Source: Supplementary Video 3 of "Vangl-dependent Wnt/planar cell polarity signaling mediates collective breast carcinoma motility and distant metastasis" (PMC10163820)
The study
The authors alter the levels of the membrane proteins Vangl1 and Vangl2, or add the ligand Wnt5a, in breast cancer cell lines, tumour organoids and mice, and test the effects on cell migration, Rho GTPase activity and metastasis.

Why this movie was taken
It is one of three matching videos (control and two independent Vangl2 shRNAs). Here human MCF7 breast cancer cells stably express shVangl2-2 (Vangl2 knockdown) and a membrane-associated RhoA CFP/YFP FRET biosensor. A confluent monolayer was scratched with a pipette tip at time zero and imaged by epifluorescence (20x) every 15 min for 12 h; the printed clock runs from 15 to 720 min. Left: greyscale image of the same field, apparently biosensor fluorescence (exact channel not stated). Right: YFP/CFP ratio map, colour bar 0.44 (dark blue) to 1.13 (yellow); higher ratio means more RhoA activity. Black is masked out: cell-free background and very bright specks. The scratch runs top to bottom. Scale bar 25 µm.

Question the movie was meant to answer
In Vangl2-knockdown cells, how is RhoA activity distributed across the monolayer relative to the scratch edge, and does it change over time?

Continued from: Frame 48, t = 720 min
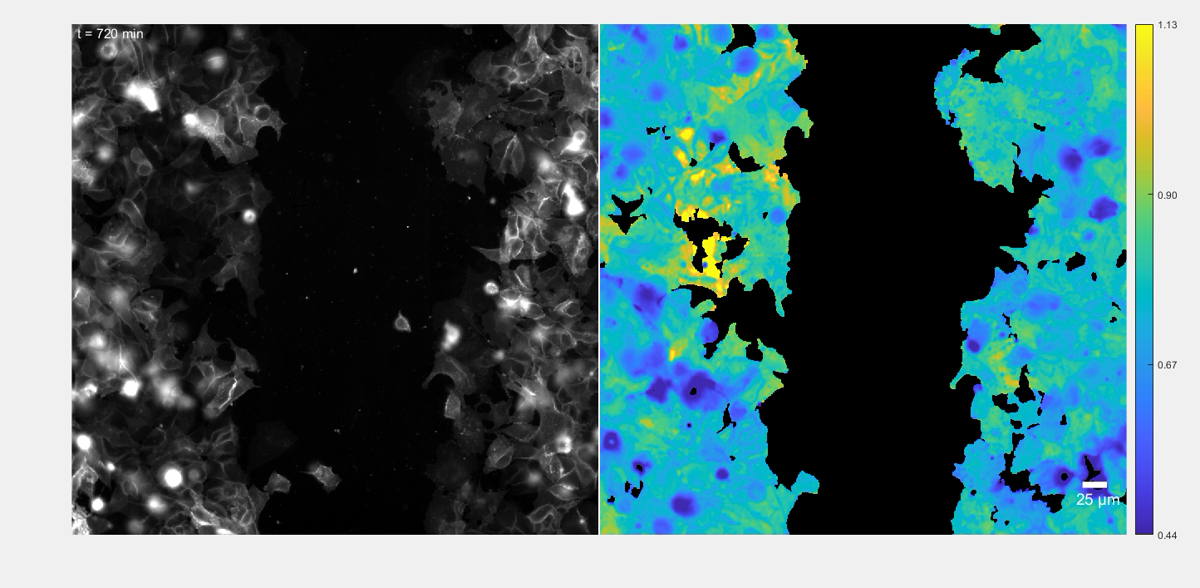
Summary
MCF7 cells form an epithelial sheet in which RhoA switches on to drive actomyosin contraction and assist protrusion, while junctions couple neighbours. At 15 min the fresh wound averages about 270 µm, with a clean, straight-sided strip about 180 µm wide along its middle, and RhoA activity is a patchwork near 0.7–0.8. Marginal cells first spread in local groups over the border beside the strip: the lower left front reads about 0.86–0.9 from 60 to 120 min, whereas the upper right front, which makes most of its advance by 285 min, drops to 0.65–0.7.

Most closure, about 60 µm, is over by 195 min, and the mean width does not change after 375 min, when much of both margins lies along the strip's edges. From about 285 min the sheet loosens: marginal cells stretch on tethers, two separate at lower left by about 375 min, and gaps open behind the edges, although contacts also reform. At least four cells divide near the left margin by 450 min. High-ratio patches are most frequent around 375–465 min and then recede, while low-ratio bodies keep spreading. At 720 min the wound is still about 140 µm wide at its narrowest.

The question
RhoA activity is patchy, with no continuous band along the scratch edge, but a weak average edge bias appears with time. At 15 min the left margin matches its interior and the right margin is slightly lower. By 465 min the outer 10 µm on the left averages 0.84 against about 0.78 some 50–70 µm inside; at 720 min it is 0.81 against 0.75, and 0.78 against 0.75 on the right. Low-ratio rounded bodies in the interior account for part of this, and masking hides dim or isolated cells.

In the matching control movie, on the same scale, ratios are higher overall (median 0.86–0.90, against 0.77–0.80 here), both margins are usually raised by about 0.02–0.06 over tissue further in, and the gap keeps narrowing to about 170 µm. The other knockdown movie resembles this one in overall ratio (0.78–0.82) and final gap (about 210 µm), with only its left margin raised. This fits lower RhoA activity and slower closure after Vangl2 loss, but these are single fields, and different scrape widths or sensor expression could contribute.

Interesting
First, the upper right front spreads at 0.65–0.7 ahead of followers near 0.87 from about 195 to 285 min; the contrast then fades, with both near 0.8 at 720 min, as the front stalls. Low RhoA activity may go with active spreading there. In fibroblasts, protrusions can carry high or low RhoA activity depending on the stimulus (PMC4766498). I am moderately sure of the pattern but not its cause; paired Rac1 and RhoA sensors, with ROCK inhibition, would test it.

Second, four rounded, dividing cells read about 0.69–0.78, slightly below their surroundings, although cytokinesis normally needs RhoA. Out-of-focus signal is the likeliest explanation. Other rounded bodies do not divide and may be dying. Confocal FRET with a RhoA-insensitive sensor plus mitotic and death markers would separate these.

Third, both margins halt for hours along the straight sides of the central strip, and only a few cells cross. Pipette tips can groove the plate, and such surface damage may affect migration rates (PMC6718675), so the stall may be partly a substrate effect; the strip is certain, its nature a guess. Stretching, gaps and tethers may follow when cells stop at this boundary, or reflect weak junctions; a link to Vangl2 is unproven. Repeating the wound with a removable barrier on intact matrix, with E-cadherin imaging and Vangl2 rescue, would test it.

